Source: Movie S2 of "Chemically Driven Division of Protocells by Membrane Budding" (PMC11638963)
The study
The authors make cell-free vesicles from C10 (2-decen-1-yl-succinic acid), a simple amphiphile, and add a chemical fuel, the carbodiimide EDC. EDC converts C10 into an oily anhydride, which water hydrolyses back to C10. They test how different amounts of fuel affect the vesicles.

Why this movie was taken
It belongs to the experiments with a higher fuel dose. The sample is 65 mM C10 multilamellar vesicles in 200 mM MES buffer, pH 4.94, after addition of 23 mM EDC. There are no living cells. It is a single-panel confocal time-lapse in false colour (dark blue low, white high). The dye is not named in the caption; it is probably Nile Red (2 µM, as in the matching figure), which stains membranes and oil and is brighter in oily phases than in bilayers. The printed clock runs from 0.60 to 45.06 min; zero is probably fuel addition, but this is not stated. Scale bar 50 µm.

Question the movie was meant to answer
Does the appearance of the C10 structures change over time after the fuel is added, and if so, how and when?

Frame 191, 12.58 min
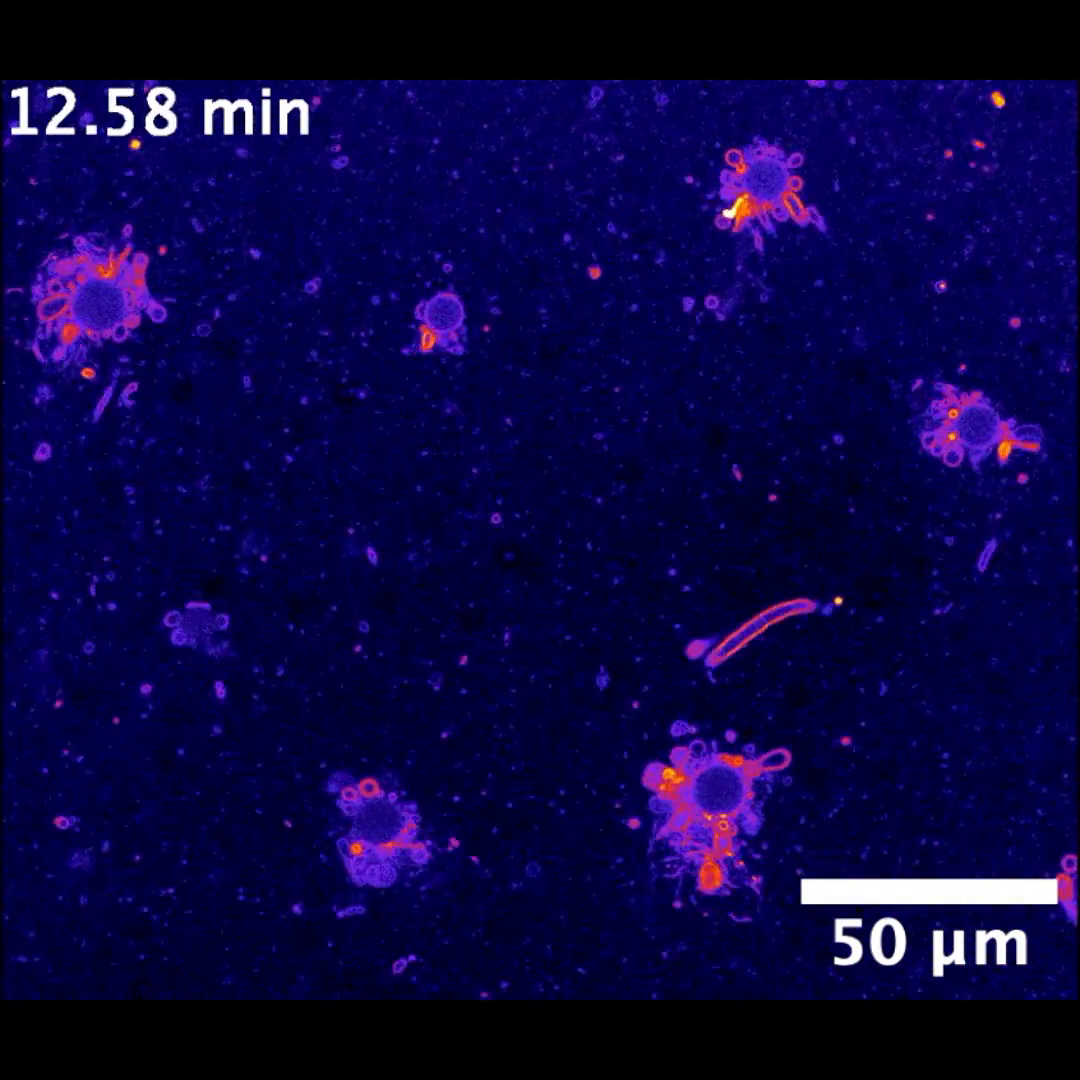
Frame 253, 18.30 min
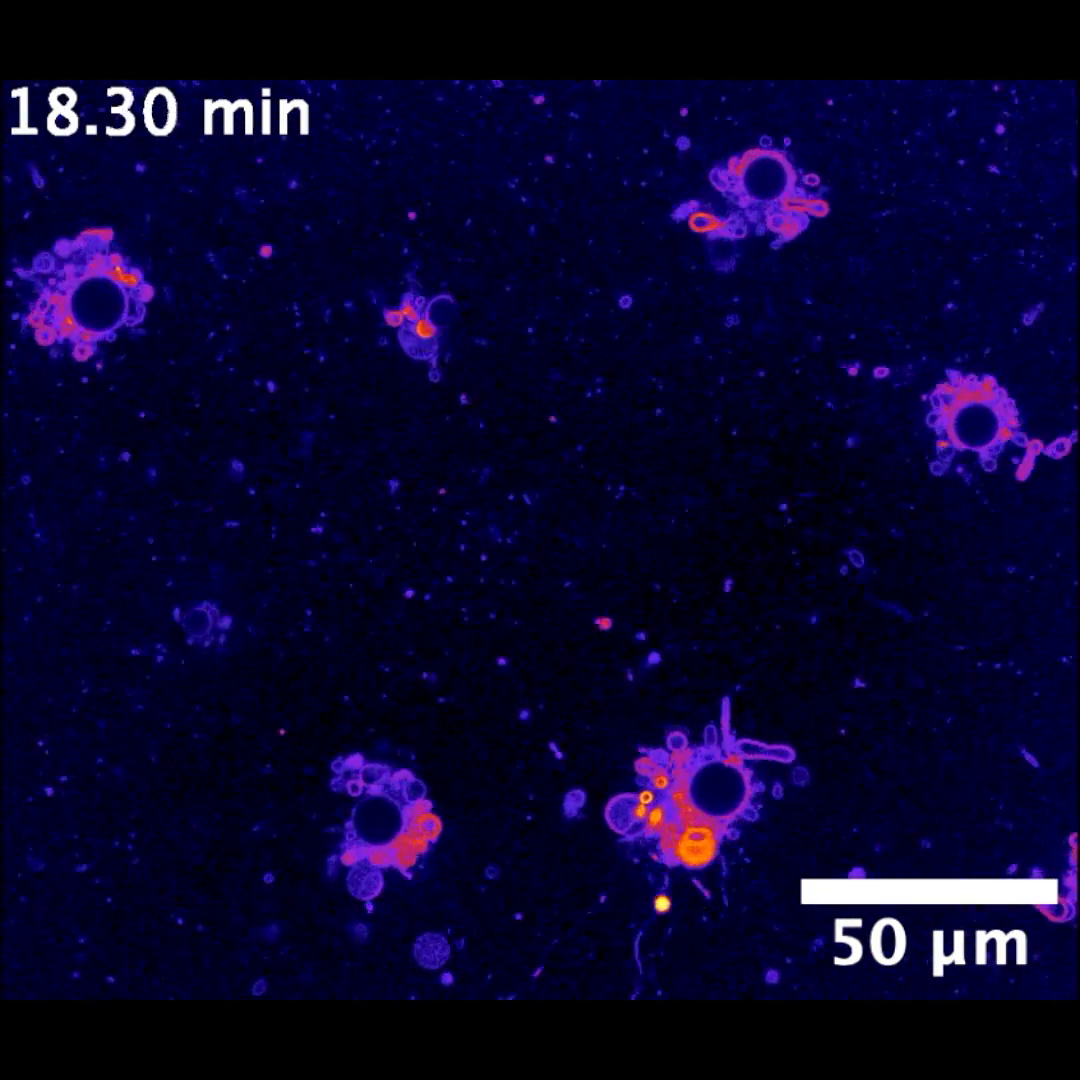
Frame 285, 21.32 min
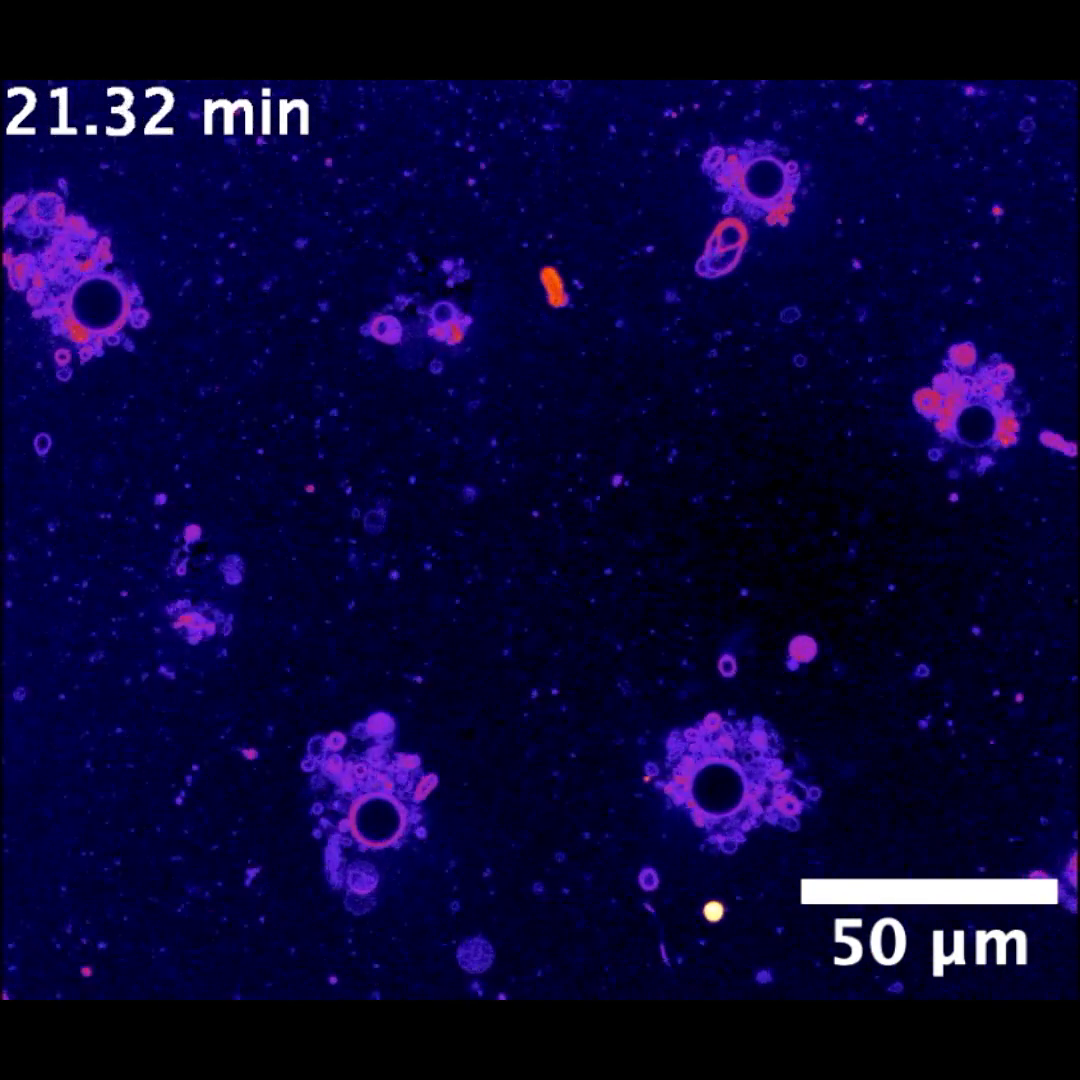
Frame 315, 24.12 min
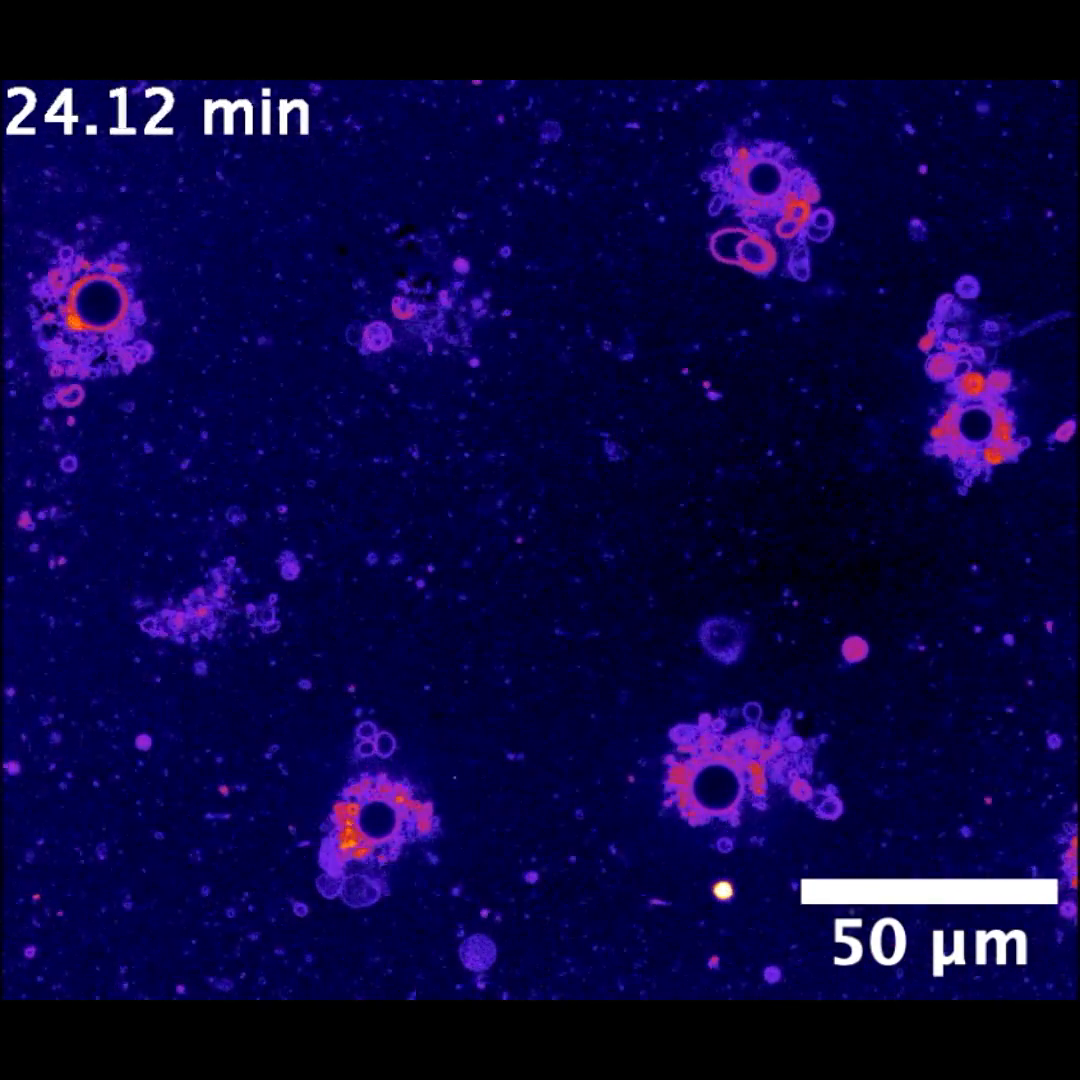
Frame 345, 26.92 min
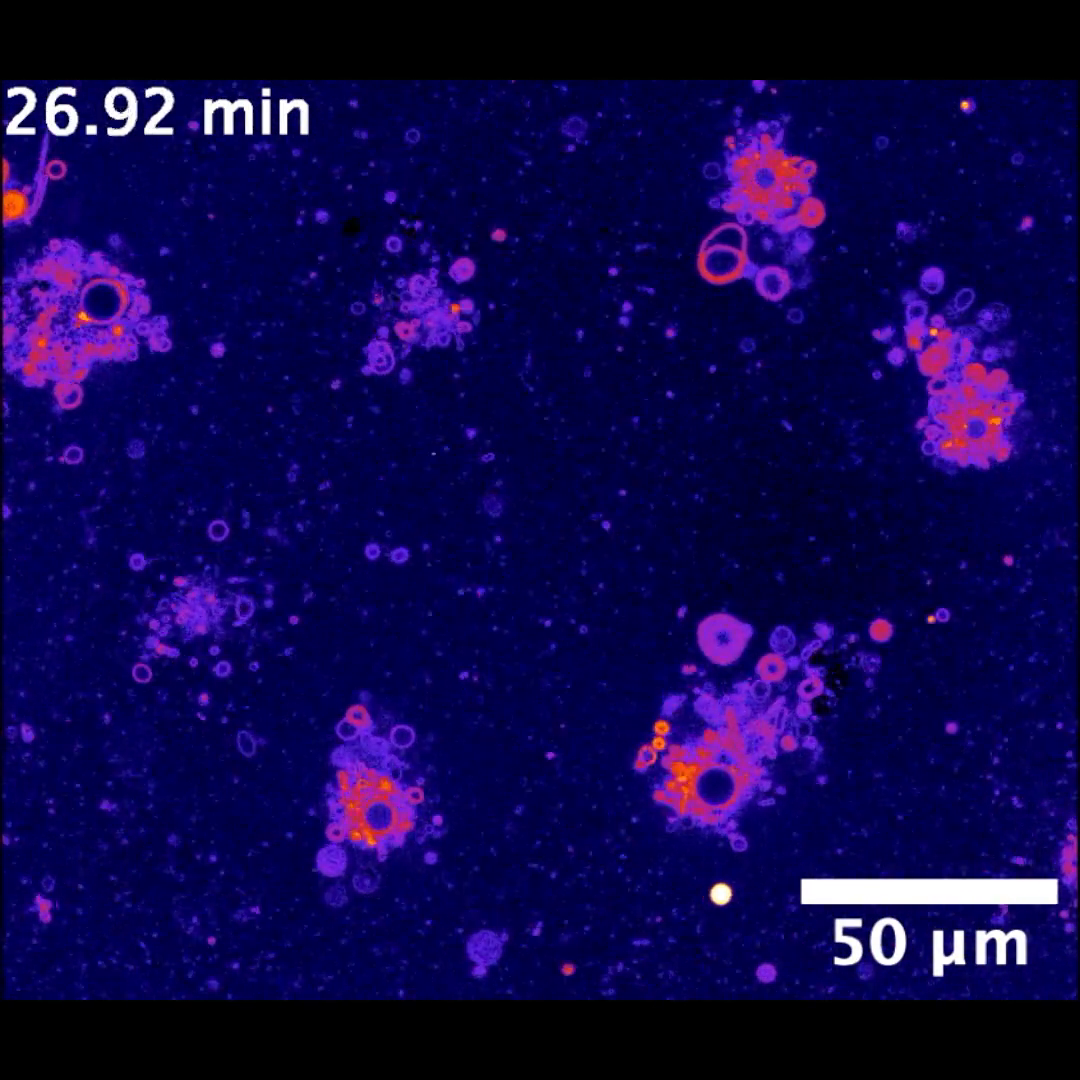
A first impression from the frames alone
Oil-like cores lose their dye signal minutes before they shrink, giving dark cores inside stained membrane. Seen: the same bodies that begin as the brightest objects fade gradually from about 14.5 to 19 min and end darker than their coats, with a sharp thin rim and no clear change in diameter. They narrow only afterwards. Known: a dye such as Nile Red normally shines more in oil than in bilayer, so a persisting anhydride core should stay bright. Inference: either core chemistry changes before core volume does (water uptake, a less dye-friendly composition), or dye in the core is bleached or drawn into new membrane and not replaced. Contrast reversal ahead of volume loss is not predicted by simple droplet hydrolysis. A shared brightness step at 16.28 min explains only part of it.

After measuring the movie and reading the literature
Oil droplets lose dye glow before they shrink
In one recording, five of five large fuel-made oil droplets went from the brightest objects in view to darker than their membrane coats, mostly within four minutes and well before they shrank; why is untested.

No test of cause can be run on these files: there is no z-stack, no bleaching control, no spectral image and no second 23 mM recording. What follows is one field with five large cores.

When fuel turns C10 vesicles into anhydride oil, Nile Red makes the oil blaze. I decoded the false colour with a sister movie's bar and followed each pinned core. All five are saturated until about 1 min and read 33-40 of 255 at 4.2 min; by 7 min the coat clearly outshines the core in five of five. The first reader saw only the tail. From 14.5 to 20 min a second, smaller fade takes all five to the background level, and a shared step at 16.28 min explains part. None of the five shrinks between 15.5 and 19.3 min, and all are smaller by 25 min. Edge error of 1.5 µm or more and some early narrowing of core D limit this. So 'dark before shrinking' stands for the second fade and, less cleanly, for the first.

Then, in four of five, the core brightens again as it narrows. Core D shows it best, from dark to a lasting bright spot. In B and E the spot is brief and could be a passing body; core A shows nothing above background.

My reading, an inference, is that the oil becomes a poor home for the dye as acid and membrane leave it, and that a remnant is concentrated at collapse. Patch signal grew as core signal fell in four of five between 4.2 and 17.2 min. But three measurements go against simple transfer to the coat: the field as a whole dims during the first fade, all five patches lose signal during the second, and dye conservation fails after background subtraction. A shared focus or gain change thus contributes, although it cannot reverse coat over core. Bleaching alone fits badly, since one nearby body stays at 230-253 for twenty minutes, but that is a single, nearly saturated body of unknown composition. A watery cavity, as in fuelled coacervate shells, predicts a nucleating vacuole that I did not see. Bulk anhydride persists past 20 min, so the early fade is not loss of oil.

The paper states the early fade and pictures dark cores at 17 and 20 min without discussing them in what I read. The 10 mM and decanoic acid movies show no dark core, but lack comparable oil cores. A single late low-dose image, a z-stack and spectral Nile Red imaging would decide.

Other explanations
1. Focus, gain or display change, about 20% as main cause. For: field-wide dimming in both fades (above), the step at 16.28 min, and a rising background later. Against: shared scaling cannot reverse coat over core, seen in 5 of 5; rims stay sharp.

2. Photobleaching, about 15% as main cause. For: continuous scanning; bright bodies drift in late. Against: one body of about 4 µm near core D reads 230-253 from 20 to 40 min under the same scan; 4 of 5 cores re-brighten. Limits: n = 1, near saturation, not tracked before 20 min, falling to 221 by 45 min, and possibly not the same oil. The field-mean rise from 5.3 to 24 includes background and incoming material, so it is weak evidence.

3. Core becomes a watery cavity, about 10%. For: dark disc, thin rim, level with the medium. Against: no vacuole seen to nucleate; smooth shrinkage; bright end spot lasting in D.

4. Brightness simply follows anhydride loss, about 5%. Against: more than sixfold fall by 4 min, while bulk anhydride takes about 11 min to halve. Bulk values are not values per droplet.

5. Something not listed, about 5%.

For the re-brightening alone: light from the coat above, or passing bright bodies, about 35%. Against: flat interior profiles (core D only) and D's lasting spot.

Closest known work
PMC11638963 (opened, the source) is the nearest: it states the early fade, attributes brightness to Nile Red in oil, and pictures the dark cores. Left as new: the timing core by core, darkness ahead of shrinkage (5 of 5), and late re-brightening (4 of 5).
PMC10582082 (opened at matched passages): fuelled coacervate droplets become shells with a dilute dark core as fuel runs low; Nile Red stays in the shell material. Same: a fuelled droplet darkens in its centre while dissolving. Differs: a vacuole, not an oil core under vesicles.
PMC9400878 (not opened, listing): single-droplet decay of fuelled coacervates. PMC10847435 (not opened, listing): core-shell coacervates by evaporation. Four searches found no closer case; they cover only titles and abstracts of open papers.

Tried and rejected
Standard colour maps fitted poorly; the S5 bar was used instead. S1 was rejected as a replicate. Conserved dye looked constant in D (intensity times diameter cubed 4638-6048) but failed after background subtraction. Transfer of dye to the coat as the cause of the second fade was rejected because all 5 patch totals fall then. Core A diameters after 27 min, E's at 4-6 min and all below about 3 µm are tracking failures. The satellite track before 20 min jumps between bodies and was not used. The title card and the repeated still at the end lie outside the analysis.

